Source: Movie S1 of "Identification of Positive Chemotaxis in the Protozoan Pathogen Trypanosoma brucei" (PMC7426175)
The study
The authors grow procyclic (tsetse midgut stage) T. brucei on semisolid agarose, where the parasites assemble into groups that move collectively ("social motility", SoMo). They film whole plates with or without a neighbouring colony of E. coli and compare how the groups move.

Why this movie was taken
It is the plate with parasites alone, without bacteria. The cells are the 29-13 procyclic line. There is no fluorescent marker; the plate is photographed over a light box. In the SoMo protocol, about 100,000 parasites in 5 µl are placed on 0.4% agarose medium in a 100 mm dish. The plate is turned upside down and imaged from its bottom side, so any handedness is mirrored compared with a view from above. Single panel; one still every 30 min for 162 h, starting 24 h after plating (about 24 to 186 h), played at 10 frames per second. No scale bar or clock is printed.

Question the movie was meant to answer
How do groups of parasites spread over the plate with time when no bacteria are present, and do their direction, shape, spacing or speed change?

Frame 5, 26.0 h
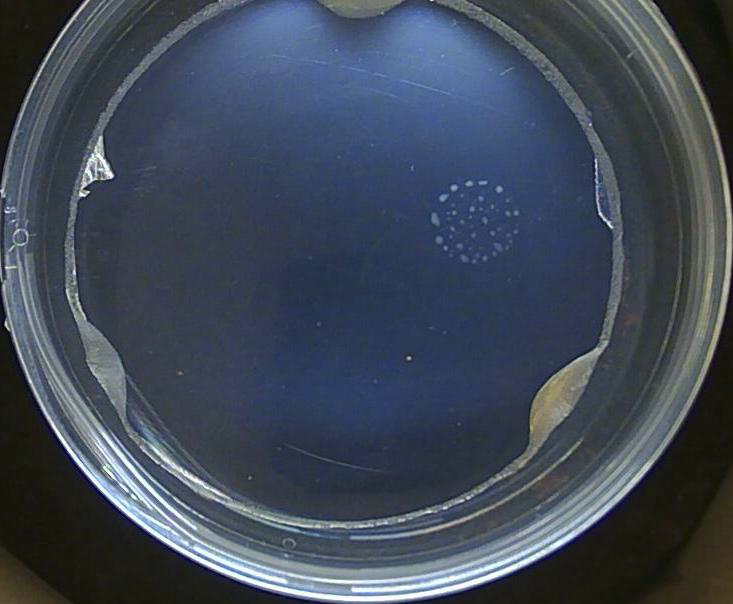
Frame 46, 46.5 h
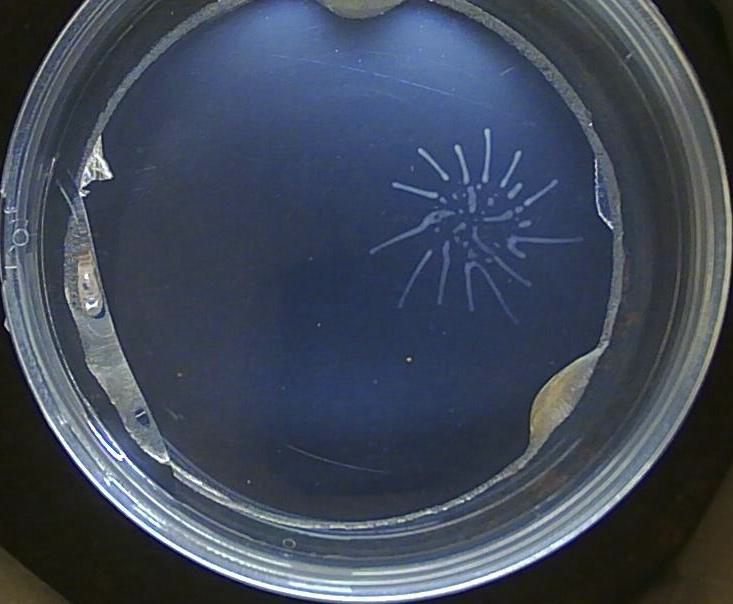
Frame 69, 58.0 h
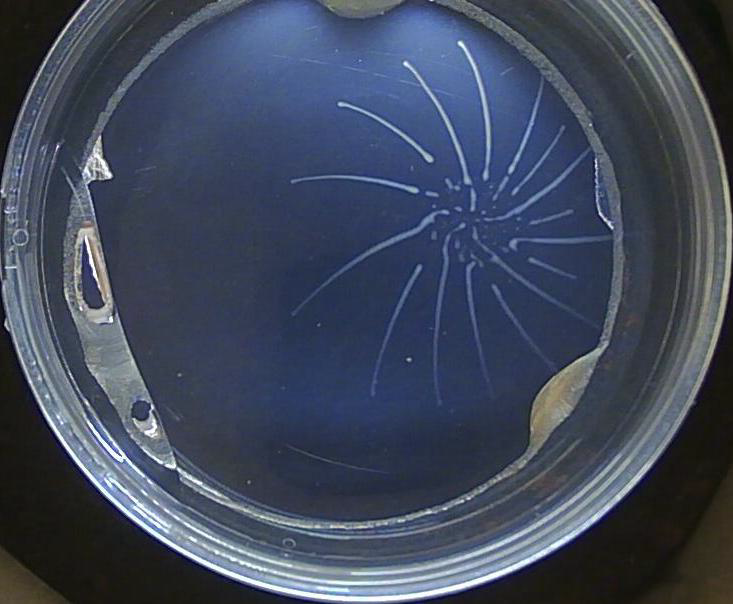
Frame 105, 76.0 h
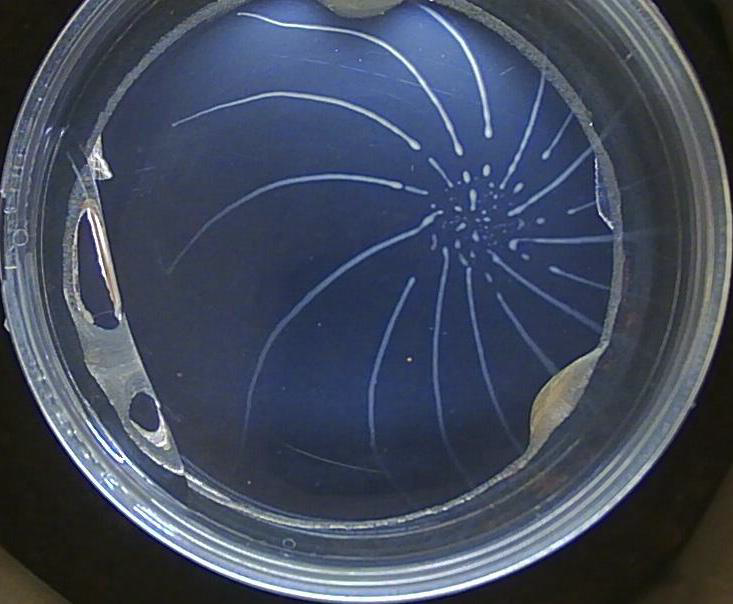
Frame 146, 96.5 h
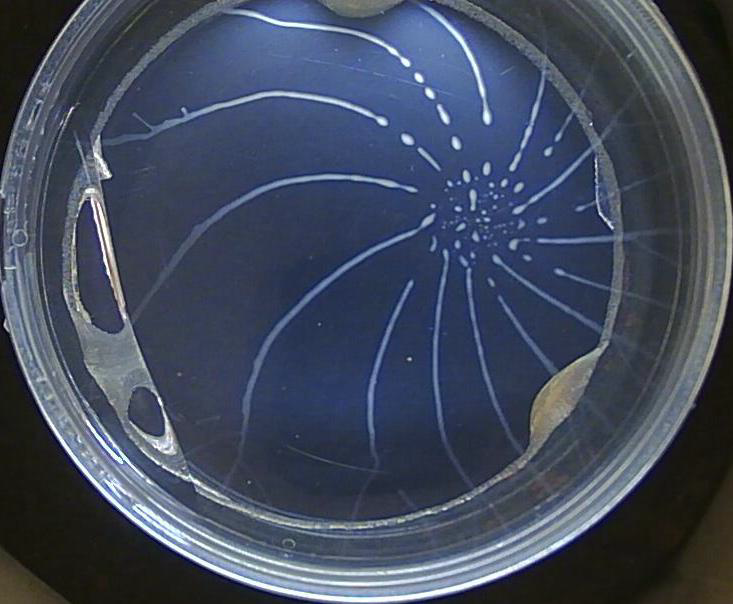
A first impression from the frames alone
All projections bend with one handedness, and they keep turning far from the colony. Seen: almost every long projection bends counterclockwise in this mirrored view (clockwise from above), making a pinwheel. The bend keeps accumulating at tips that have no visible link to the colony, while the track already laid down stays put. Inference: a chiral property of single cells (helical body, rotating swimming, flagellar beat against a surface) is carried up to centimetre scale and renewed at each front. Tilt or drying would favour one side of the dish, and repulsion between neighbours has no handedness of its own. How cells milling in a fluid film convert their chirality into steering is not explained by the background.

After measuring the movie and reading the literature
Parasite streams all bend the same way
On a plate without bacteria, almost every stream of trypanosomes bends in the same rotational direction and goes on bending for centimetres, a habit the source paper and a 2014 paper already describe; its cause was not tested here.

The cause proposed by the first reader, chirality of single cells carried up to the scale of the colony, cannot be tested with these movies. It would need upright and rotated plates, mutants, or cell tracking at a tip. My one attempt, flow at a filmed tip, was uninformative.

The pattern itself is there. Procyclic trypanosomes leave the inoculation site as long streams that form a pinwheel. I traced the streams as ridges and measured their turning. At 54, 64 and 76 h all 16, 18 and 15 traced segments turned counterclockwise on screen, about 20 degrees per 100 pixels; after removing rim artefacts, 14 of 14 at 76 h. These are the same streams seen repeatedly on one plate. The same code returns clockwise values for a scratch and for segments on other plates. At 76 h the turning has no preferred side, but at 54 h it is uneven around the dish.

The turn also accumulates. In five open-side streams heading advanced in 25 of 26 intervals of 45 pixels; the exception turned back near the rim. The rate is not constant: by thirds of the path, some streams turn faster outward and others slower. The older trail stays put, with 89% of an earlier ridge overlapping the later one against 26% for a shifted control. The tips are not isolated groups: the gaps lie near the colony and each tip is joined to its trail.

The second parasites-only plate repeats the hand in 15 of 18, 14 of 16 and 16 of 19 segments, with a few clockwise ones. On plate S4, with the colony on the opposite side, eight of nine tips are displaced counterclockwise, but bending along the zigzag streams has no significant sign, 7 of 13 at frame 110. In S2 the pinwheel is visible until bacteria redirect the streams.

Tilt, light or drying explain a shared rotational sense poorly, and repulsion alone has no hand. A set-up effect common to one laboratory's inverted plates cannot be excluded from this paper. A property of the parasites is the best account, mainly because another laboratory saw the same hand.

The finding is not new. The source paper says that projections curve clockwise from above and counterclockwise in its videos because they were filmed from below, and its Fig. 1B shows this plate. Imhof and colleagues reported in 2014 that solitary communities always project clockwise. A later model paper lists chiral fingers as not captured. Fig. 3, which also shows this movie, remained unopened when calls ran out. What is left is a modest measurement of turning and an acknowledged open question.

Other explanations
1. Tilt, drying, light or airflow. These favour a direction, not a rotational sense, and S1 streams share the sense at every azimuth; the sense leans the same way with the colony moved across the dish. The uneven frame-60 fit (cos 20.1) and weaker turning towards the near wall allow them as modifiers. About 5% as the cause.
2. Repulsion between neighbours or from the rim. It has no hand of its own; a shared sense chosen by chance would give mixed plates, and 4 of 4 lean one way (S4 weakly). About 7% alone; likely modifier near the rim.
3. Set-up handedness, such as swirling when pouring or spotting, or rotating airflow. Not excluded within this paper: one laboratory, one protocol, all plates inverted. A second laboratory reporting the same hand argues against. About 11%.
4. Camera distortion or drift: about 1 px drift and static trails. Under 2%.
5. Bacterial attraction: absent in S1 and S3; in S2 and S4 it overrides the hand.

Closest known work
Nearest besides the source: PMC4214818 (Imhof 2014, opened): 'when communities were plated on their own, the radial projections always grew in a clockwise direction (Figure 1, 72 h)', overridden by neighbouring communities. Same finding in AnTat 1.1; the passage gives no curvature measurement.
PMC7426175 (source, opened): same movie and same handedness stated. What is left as new is only the measured turning along the path and its weakness in S4.
PMC13489481 (opened): reports that chiral fingers exist, are not captured by its model, and suggests asymmetric propulsion; same open question.
PMC5308837 (opened; abstract): chiral shape and swimming of single cells; no link to stream curvature in passages read.
PMC7987620 (opened): radial paths 'often curved'; no hand in passages read.
PMC2813273, PMC11653114, PMC8807625, PMC5352147 (opened): keyword search found no statement on handedness of the streams.
PMC3248392 (Proteus) and PMC13710842 (Dictyostelium): titles and abstracts only, not opened; analogous spirals in other organisms.

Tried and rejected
- My earlier claim of a roughly constant turn per path length: withdrawn, because the path thirds in a check disagree.
- Automatic tracing in S2 and S4 includes bacterial-colony and rim edges; S4 was re-read by hand as base-to-tip azimuth, which measures tilt, not bending.
- Minimal-path tracing of S3 jumped between tracks (steps of -98 and +114 deg) and was discarded.
- Optical flow for one-sided circulation at the S5 tip: a synthetic shift was recovered, but the real signal was small and confounded.
- Fig. S2B tip curvature is a different quantity.

